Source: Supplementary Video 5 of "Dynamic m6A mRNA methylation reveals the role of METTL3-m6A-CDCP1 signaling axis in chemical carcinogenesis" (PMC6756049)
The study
The authors profile m6A, a chemical mark on mRNA, in human epithelial cells transformed by chemical carcinogens. They then raise or remove the m6A-writing enzyme METTL3 and one of its target genes, CDCP1, and test growth, migration and invasion.

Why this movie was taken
It is one of a set of scratch wound assays. The cells are SV-HUC-1 human uroepithelial cells, labelled SV-HUC-1-METTL3, which the text indicates means METTL3 overexpression; no carcinogen is mentioned for this movie. A separate movie shows the control cells. A confluent layer in a 96-well plate was scratched with a pin tool and filmed in an IncuCyte by phase contrast. Single panel, no fluorescent marker: the yellow and blue tints are probably analysis-software wound overlays, but the paper does not explain them. The printed clock runs from day 0, 0:00 to day 1, 0:00 in about 49 distinct frames, so roughly 30 min apart, although the methods say hourly scans. No scale bar.

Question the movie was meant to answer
How do SV-HUC-1 cells with extra METTL3 behave at a scratch wound over time, for comparison with control cells?

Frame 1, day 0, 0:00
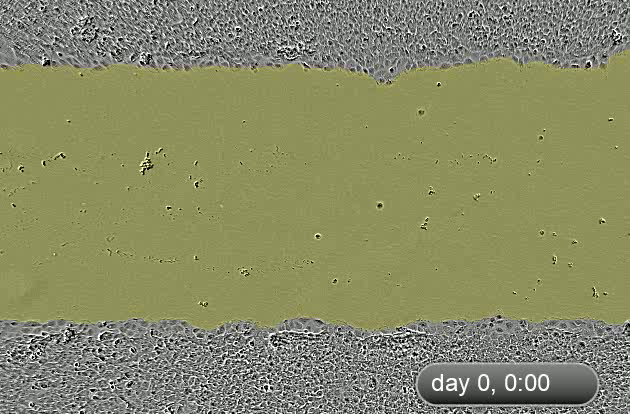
SV-HUC-1 cells are immortalised human uroepithelial cells that grow as a cohesive sheet joined by cadherin junctions. In epithelia generally, a scratch removes neighbours from one side of the margin cells; released from contact, these extend Rac- and actin-driven lamellipodia, grip the substrate through integrins and pull on the cells behind, while crowded followers spread and some divide. Here the cells carry extra METTL3, the catalytic subunit of the complex that writes m6A on mRNA. That mark alters how transcripts are translated or degraded, and the target CDCP1 is a membrane protein known from other work to signal through Src-family kinases and favour motility. The movie cannot show m6A or CDCP1; it reports only how fast the gap fills, which combines migration, spreading and division and needs the control movie for comparison.

The wound is now fully open. Two tightly packed sheets face each other across a gap, marked by the analysis overlay, that takes up well over half the field height. It holds only scattered specks, small clumps and a few round bodies, probably debris and detached cells. Along both margins a thin row of cells looks broader and flatter than the crowded cells behind, so spreading into free space has probably begun, but no cell has yet crossed.

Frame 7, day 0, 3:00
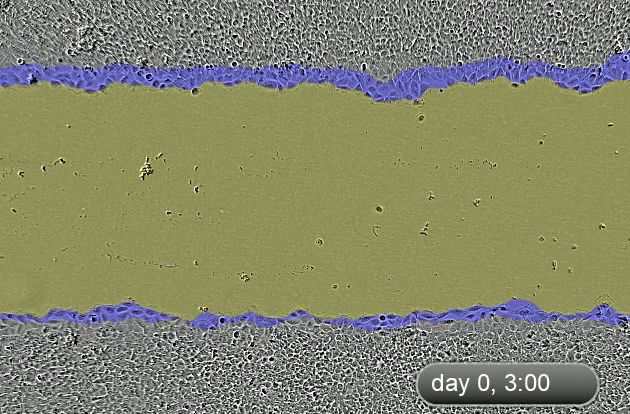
The marginal urothelial cells have moved from spreading to advancing as a connected front, and cells now cover ground that was bare at time zero (the newly tinted band). They have flattened and enlarged well beyond the packed cells behind them, and they keep their shared borders, with no cell breaking away. This points to leaders pulling on neighbours through intact junctions, probably with lamellipodia driving the edge; thin ruffled fringes show at some tips. Spreading and crawling probably supply most of the new cover, since three hours is short for division to add much.

The upper sheet seems to outrun the lower one, but gap debris shifted the same way early on, so the field moved against a fixed wound mask. Allowing for that, both margins advanced by almost equal amounts, and the lower sheet's early "retreat" was probably not real. The gap has already narrowed by about a seventh, at a near-even pace from the first half hour, slightly unevenly along each front. Whether METTL3 speeds this needs the control.

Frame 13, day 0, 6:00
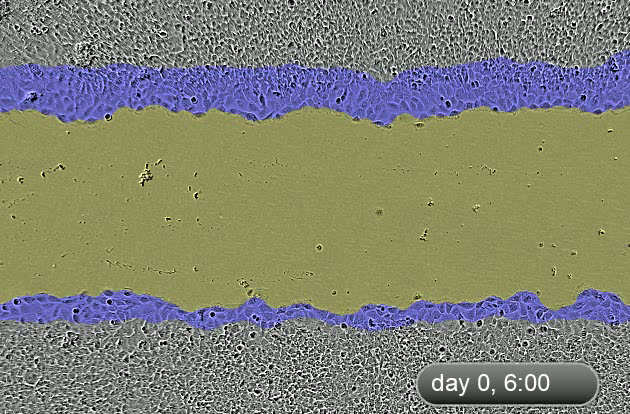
The sheet has gone from marginal spreading to collective migration several rows deep. Broad, flat cells lead the upper front, while small, crowded cells behind them have entered the former wound. This suggests that pull from the leaders, probably passed through cadherin junctions, and pressure from the crowded sheet are drawing followers forward. The fronts stay continuous with no cell escaping, so the extra METTL3 has not visibly made these cells scatter.

The gap lost about a sixth of its remaining width, but in distance the cells gained only about 5% more than in the first three hours. They were thus close to full pace almost from the start, with no clear lag for polarising or building adhesions; that preparation may have begun before the first frame. Both margins contributed. The upper still looks somewhat ahead after allowing for a small continued downward field shift. The lower front has become more scalloped, with multicellular bulges beside lagging stretches, probably from local differences in leader traction.

Near the upper edge, a rounded cell is followed by paired round bodies, consistent with mitosis, but a few divisions would explain little of this advance.

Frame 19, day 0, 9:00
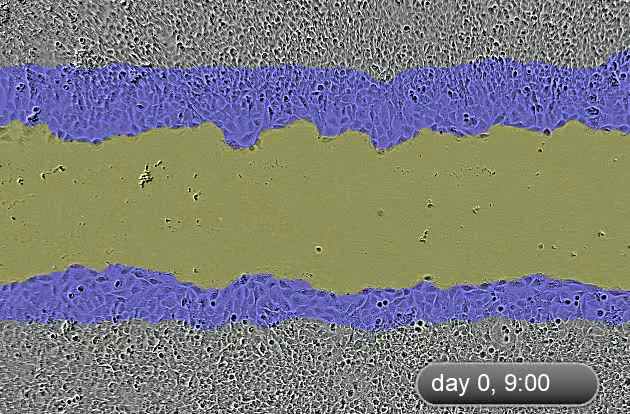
The sheets are closing at a steady pace, now with a few stretches of the front leading, probably where traction is strongest. The gap lost a little over a fifth of its remaining width; in distance the cells covered slightly more than in the previous three hours, so the pace is being held with at most a small gain. Debris barely moved, so the lower sheet's advance, at least equal to the upper's, is real.

The upper front has grown blunt multicellular fingers. One emerged near 7:30 and lengthened behind a few leading cells. The other lies below a projection left by the scratch, so it probably inherited that head start. In other epithelia, leader cells with strong Rac-driven protrusion pull such fingers, while contractile actin can hold the concave stretches between them. Along the lower front, lagging bays filled as neighbours caught up, and cells overran a line of debris.

All fingers remain joined to their sheets, still showing no scattering. Scattered rounded cells, some paired, suggest divisions, but probably contribute little cover.

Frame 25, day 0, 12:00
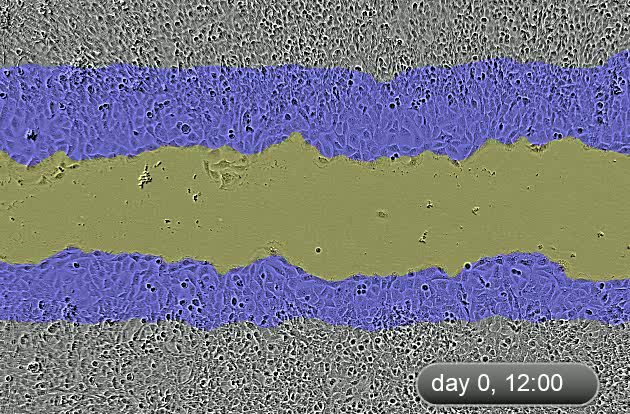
The sheets are holding a nearly steady advance and have now covered a little over half the original wound. The gap lost roughly another quarter of its remaining width. In distance, the scored gain is about an eighth less than in the previous three hours, but that shortfall is about what the software misses by scoring very flat leading cells as bare, so crowding at the rear and the shrinking gap have not clearly slowed the cells.

The central upper finger has broadened into a blunt lobe as its flanks caught up, while the notch beside it lags. The lower sheet has pushed out new multicellular bulges. Leadership is thus probably local and temporary, passing between edge cells.

At two places on the upper front, these very flat cells lie ahead of the tracked edge. One group occupies the earlier finger's tip, so it is probably made of thinly spread leaders still joined to the sheet. In the other, near the left end, two cells have crawled past a line of debris and form its outermost tip, with thin material still behind them.

Rounded cells, some paired, are more numerous in the re-covered bands, but roughly in step with the bands' growing area. Some are probably dividing, though some could be dying; nothing yet shows that room itself raises division.

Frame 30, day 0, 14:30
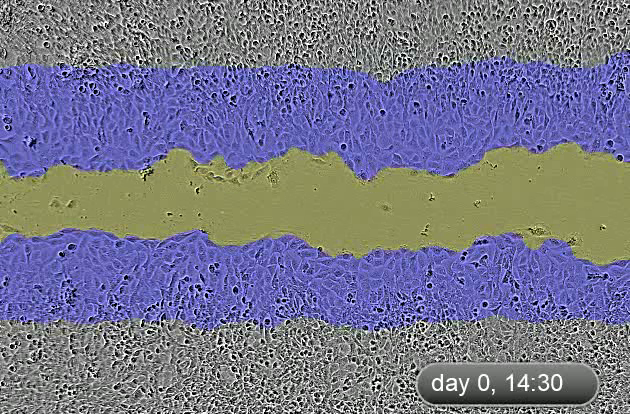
The two sheets are closing at an undiminished, perhaps slightly faster pace. The gap lost about 30% of its remaining width in 2.5 hours, and roughly 70% of the original wound is now covered. The lower sheet appears to gain about twice as much ground, but gap debris shifted toward the upper sheet with the field, so the real advances were similar, the upper if anything a little ahead.

Leadership keeps changing along the fronts. A new pointed bulge has formed on the upper sheet, while its left-hand cells have caught up with the debris clump. The flat group at the central lobe was scored as covered, then bare again, so these thin leaders come and go in the measurement while the cells remain.

Single-cell movement now appears beside the collective advance. The two outermost cells near the left left the upper front between about 12:30 and 13:00 and by 14:30 lie about midway across the gap, still side by side, with smooth bare ground behind them and no visible link to the sheet. They have probably detached, though an unseen thin lamella could still join them. The control movie also shows a lone cell crawling ahead of its front at a similar time, so such rare separation is not a special sign of extra METTL3.

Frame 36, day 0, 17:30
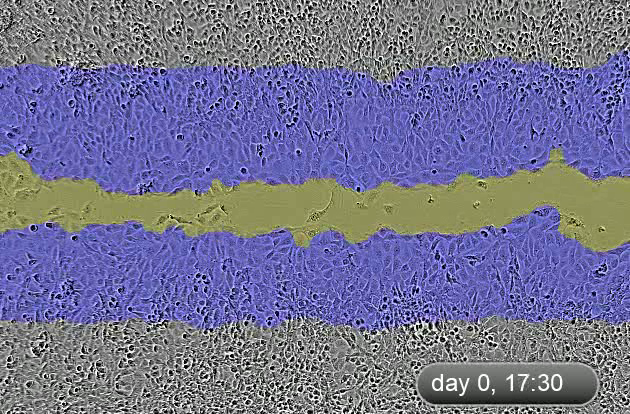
The sheets are entering the last phase of closure, with single-cell crawling adding to the collective advance. The pair that had left the upper front kept going and reached the lower front by about 15:30, where the two cells merge visually with its edge. A granular cell just ahead of the upper front then pulled away, spread a broad curved lamella by 16:30 and crossed most of the gap, ending close to the lower front. Cells can therefore leave this sheet and cross alone, but only a few do, and the control movie has lone crawlers too, so METTL3 need not be the cause.

The scored gap lost nearly two-fifths of its remaining width, a slower pace in distance than before, and roughly four-fifths of the wound is covered. The slowing is partly false: thin cells from the lower front, and spread cells at the left end, are scored as bare.

Gap debris stayed put, while a clump at the upper margin travelled with that sheet, confirming real advance. The upper front straightened as lagging bays caught up with its lobes. On the lower front, one bulge lengthened toward the opposite sheet, and flat angular cells nearly bridge the narrowest stretch, but no fusion is clear.

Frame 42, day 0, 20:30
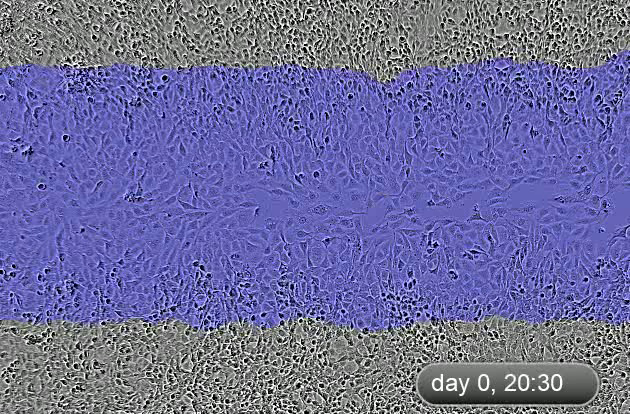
The two sheets have met along part of the wound, but closure is incomplete. Contact began at the narrowest stretch in the left half, where flat angular cells were already bridging: by 18:00 to 18:30 these cells touch both fronts, and from 19:00 the link widens. By 20:30 cells form a nearly continuous layer across that half, the earlier separated cells apparently taken up. New cadherin contacts probably calm protrusion there and let closure spread sideways like a zipper, though junctions cannot be seen.

The software scores the wound as fully closed from 20:00, yet smooth, cell-free patches remain between the fronts in the right half. That jump is a scoring error, so an endpoint read from this mask would overstate the closure rate.

The right half has nonetheless lost most of the bare ground it had at 17:30. Both margins closed in, and granular cells from the lower sheet's flank crept into the gap and stretched along it, breaking one strip into separate patches, while upper margin cells lie elongated parallel to their edge. Debris there stayed put, so this is real crawling. Closure here is thus partly zipper-like and partly head-on.

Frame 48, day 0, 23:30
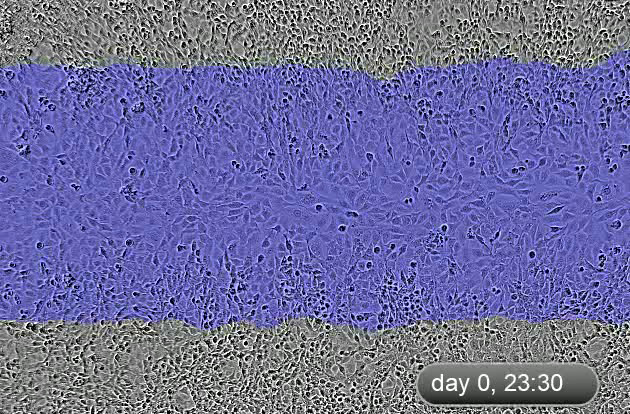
The two sheets have now joined along essentially the whole wound, ending net advance and leaving a continuous but still uneven layer. The remaining strip shrank most in the first hour, filling from the already joined stretch and from a pocket at the far right, while its margins also converged. That partly supports zipper-like closure. Only thin slits remained by about 22:00 to 22:30, so real closure came about two hours or more after the software's 20:00 score; tiny gaps under very flat cells cannot be excluded.

Granular cells that had crept into the gap stayed put and were enclosed by neighbours. Seam cells remain broad and many lie along the join, while cells near the original margins stay smaller and crowded, so density has not yet evened out.

More rounded cells appear near the seam. At least three that were round at 22:30 had each become a close pair by 23:00, consistent with mitosis; one was still flat at 22:00, so rounding and splitting took about an hour or less. Division probably now helps fill out the thin layer, but did not drive closure.

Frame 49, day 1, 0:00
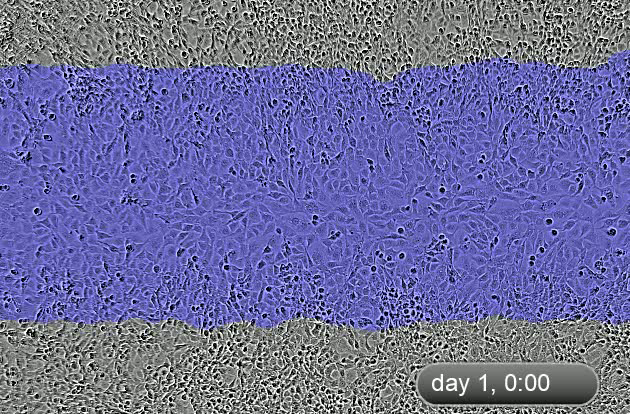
With the two sheets joined, the urothelial layer shows no further directed advance in this last half hour and mainly renews itself cell by cell. Seam cells and the wider field shifted downward together, so that displacement is not migration. Broad, flat cells still lie along the join, with denser cells toward the former margins, so contact has stopped the fronts well before density evens out.

Cell division continues in the re-covered area. Below the seam at the right, one round cell has become a closely apposed pair, consistent with mitosis, while a pair above the seam has probably begun to re-spread as daughters. Nearby, two dark, spindle-shaped cells appear to have retracted into round bodies, probably to divide, though dying or loosening cells could look similar.

At this same 24 h the control wound, which started at nearly the same width, is still open by about 15% of its original width. The extra-METTL3 cells have therefore closed faster in this pair of wells, and the rate before contact remains the fairest measure of how much.

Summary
Scratching freed SV-HUC-1 margin cells from neighbours on one side. They flattened, probably extending actin-driven lamellipodia, and drew the sheet behind them forward, presumably through cadherin junctions. At 0:00 the margins had just begun spreading; by 3:00 connected fronts had closed about a seventh of the wound. Collective migration several rows deep then held a nearly constant pace until about 17:00, with both sheets contributing once field shifts are allowed for. Blunt fingers and bulges appeared, broadened and were overtaken, so leadership was local and temporary. Just over half the wound was covered by 12:00 and about 70% by 14:30. A few cells moved ahead alone: a pair left the upper front around 13:00 and reached the lower one by about 15:30, and another cell crossed most of the gap by 17:30. Contact began on the left between about 18:00 and 19:00, and closure spread, partly zipper-like and partly head-on, into the right half. The sheets joined almost fully between about 22:00 and 23:30. Round cells becoming pairs indicate division, but the early advance came mainly from spreading and crawling. By 24:00 directed advance had stopped, while density remained uneven.

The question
The movie shows clearly that SV-HUC-1-METTL3 cells close this wound within 24 h, mostly as cohesive sheets. The 6:00 and 14:30 frames show steady advance from both margins, 20:30 shows partial joining, and 24:00 shows a continuous layer. The software's full closure at 20:00 is too early, because bare patches remain at 20:30. Set beside the control movie, which began at nearly the same width, these cells closed faster: up to 17:00 they lost about 4.8% of the original width per hour against 3.8%, reached half closure at about 10:30 against just after 13:00, and joined while the control was still about 15% open at 24:00. The lead is modest at 3:00 and grows, which fits faster sustained movement more than an earlier start. This is one well each, so it supports but does not prove an effect of METTL3. Neither movie shows METTL3 level, m6A or CDCP1, or fully separates migration from proliferation. In other work, directing m6A onto CDCP1 mRNA in SV-HUC-1 cells raised CDCP1 protein and increased both migration and proliferation (PMC7712571), so that route is plausible here.

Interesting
1. A few cells left the fronts from about 13:00, and three crossed all or most of the gap. Junctions may loosen locally, perhaps through a transient partial EMT, but the control movie also has lone crawling cells, one of them a floating round cell that settled and spread. I am fairly sure of the crossings, not of their cause, and see no sign that they are special to METTL3. Test: track single cells in control, METTL3 and METTL3 plus CDCP1-knockdown wells, with E-cadherin and vimentin staining.

2. Round cells became more numerous in the re-covered bands, but mostly as the bands grew; a clearer rise came near the seam in the last hour or two. The crowded rear sheets also look more rounded with time. Round cells seen to become pairs suggest mitosis, but crowding, extrusion or death could contribute. I am sure that some divide but unsure of the mix. Test: FUCCI, EdU and caspase reporters, and mitomycin C to measure division's share of closure.

3. Seam cells stayed broad, many lying along the join, beside denser former margins. Contact may stop advance before density or tension equalises. I am moderately sure of the pattern. Test: film for 48 h with nuclear labels, E-cadherin and YAP imaging, and traction maps.

